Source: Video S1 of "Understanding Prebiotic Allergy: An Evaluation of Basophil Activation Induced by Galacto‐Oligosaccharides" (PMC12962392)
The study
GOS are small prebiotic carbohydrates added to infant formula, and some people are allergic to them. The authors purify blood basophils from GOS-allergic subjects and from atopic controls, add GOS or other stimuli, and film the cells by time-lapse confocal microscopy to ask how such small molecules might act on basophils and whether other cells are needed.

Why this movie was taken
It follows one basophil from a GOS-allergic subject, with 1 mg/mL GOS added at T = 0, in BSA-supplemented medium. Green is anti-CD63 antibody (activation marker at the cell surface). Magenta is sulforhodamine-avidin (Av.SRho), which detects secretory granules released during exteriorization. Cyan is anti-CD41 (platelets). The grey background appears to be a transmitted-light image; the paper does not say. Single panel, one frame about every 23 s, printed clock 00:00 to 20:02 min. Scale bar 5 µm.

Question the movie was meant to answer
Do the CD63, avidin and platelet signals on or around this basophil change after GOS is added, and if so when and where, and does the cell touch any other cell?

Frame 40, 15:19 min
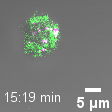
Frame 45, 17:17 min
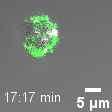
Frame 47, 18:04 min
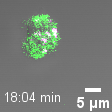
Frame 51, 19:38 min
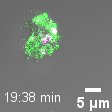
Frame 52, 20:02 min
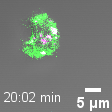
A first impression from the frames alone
Late cytokinesis-like layout: matrix gathers in a waist band while CD63 is densest at the two poles. Frames: as the cell lengthens and its side opposite the main patch turns concave, upper inner avidin sites move toward the lower pole while the lower inner site has moved up, and they join on the central face. By 18:51-20:02 the notch, the central cluster and the main patch lie roughly across one waist, while CD63 is densest at the upper and often the lower pole. The notes treat convergence and retraction separately; the shared geometry suggests one process. Inference: a one-sided equatorial actomyosin band could draw cortex and tethered open granules toward the waist while the poles relax and extend. Recapture toward the cell centre would not by itself predict the notch or elongation.

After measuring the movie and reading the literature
Late bend in one basophil, not cytokinesis-like furrow
In the one cell filmed, late after the allergen was added, the basophil stretches and caves in on one side while two of its exposed granule spots slide toward the middle, but the parts do not line up in space or time like the waist of a dividing cell.

What cannot be tested comes first. There is one cell, no other movie, no depth, and no actin, myosin or adhesion label. Cause and mechanism are therefore inference, and the test for retraction from left-behind material gave a mixed result.

The shape change is real. This basophil is nearly round until about frame 38, then lengthens to an aspect ratio of 1.3-1.45 and caves in on its left side by roughly 2 µm. The transmitted-light edge moves inward about 3 µm, and the paper's bright-field panel shows the bean shape.

Some granule matrix also moves. Of six robustly tracked avidin sites, two upper inner ones slide 1.2-1.9 µm toward mid-cell in frames 42-51, with little sideways movement, and join a central cluster. Stretching alone would have separated them.

The cytokinesis-like layout does not hold. Only those two sites move waistward late. The lower inner site rose before the notch was deep and then moved back down; two end-near sites moved outward; the main patch stayed still at 0.3 of cell length, away from the notch at 0.46. The opposite side never indents and mid-cell is not the narrowest part. CD63 was already 1.6-1.9-fold higher at the upper end before the notch, was indistinguishable from the middle at frames 46-50, and is clearly bipolar in one of eight late frames, the last. Display saturation limits these ratios. Frame-to-frame coupling of site movement and edge is not significant, though half-way times are similar.

I favour one-sided retraction and bending on poly-D-lysine glass, at about 50%. Late specks beside the notch recur more often than in a mirrored control (26/76 versus 5/76), but their number falls with time and the early comparison is near null. Folding in depth remains the strongest rival, since it too would bring sites together along one direction.

The paper shows the endpoint in Figure 1D without describing it; the other published series, Figure 1B, has no evident notch. The nearest opened work, in activated RBL cells, reports final peripheral retraction and actin-directed receptor clusters at 10 nm/s, close to the 9 nm/s seen for one site here, which proves nothing about cause. In detached Dictyostelium, surface particles did not follow cortical flow, a caution against the furrow analogy. What remains is a modest lead: an axial slide of two exposed sites in one cell.

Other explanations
1. One-sided equatorial actomyosin band (finder): about 8%. For: U1/U2 axial motion, concavity at s about 0.46, similar half-times. Against: only 2 of 6 sites go waistward late; C moves up before and down during the notch; M static at s 0.3; no narrowing at mid-cell; CD63 upper excess precedes the notch. Its direct test, myosin imaging or inhibition, cannot be run.
2. Out-of-plane fold or tilt foreshortening the face: about 25%. For: axial approach with x nearly unchanged; no z information found in the Methods passages. Against: M does not move and L and PR move outward. Needs z-stacks; cannot be run.
3. Active local cortical flow after degranulation without a furrow: about 10%. For: U1 speed about 9 nm/s resembles the 10 ± 4 nm/s of receptor clusters in RBL cells; a numerical resemblance only. Against: neighbour M is static, direction reverses for C.
4. Recapture or compound fusion toward the centre: about 5%. For: merger. Against: U1/U2 do not converge in x; C leaves mid-cell.
5. Drift, focus or display artefact: about 2%. Against: bright-field notch, static M. The bipolar CD63 part is, however, largely early or confined to the last frame.

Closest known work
Nearest opened: PMC6405992 (passages). Activated RBL cells: cortical F-actin symmetry breaking, disassembly and reassembly; final global retraction of peripheral lamellipodia (32 of 35 spreading cells); actin wave restricting and directing FcεRI clusters at 10 ± 4 nm/s (21 of 21). Same: IgE-effector cell, minutes, retraction and directed surface material. Differs: rat line, activating glass, basal TIRF, receptor clusters. Left as new: one human basophil in which 2 exposed avidin sites slide axially past a static patch as one side caves in.
PMC9954420 (passages): GEF-H1/RhoA, spreading and granule movement in mast cells; no furrow in passages read.
PMC12849310 (passages): in detached Dictyostelium, cortical flow rises in cytokinesis but membrane components are static; surface particles did not move with cortical flow in detached cells. Weakens the analogy.
PMC6048188 (passages): single-RBL release imaging; no convergence in passages read.
Not opened, search openings only: PMC5117871, PMC12013513, PMC3808352.

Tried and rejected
Whole-cell stretch alone: U1/U2 move inward. Stage drift: M static. CD63-free gap mimicking a notch: bright field shows it. CD63 fifths excluding avidin pixels: biased, replaced by all pixels with bootstrap. Tracks E, FL, PL jump between weak spots; PR is used only from frame 38. Speck accumulation as proof of retraction: came out against accumulation, mixed on persistence. Rim-sector CD63 was mixed: top and bottom rims above right late (76 and 96 versus 62 at frame 52), left rim 61; avidin pixels excluded there, so not decisive.

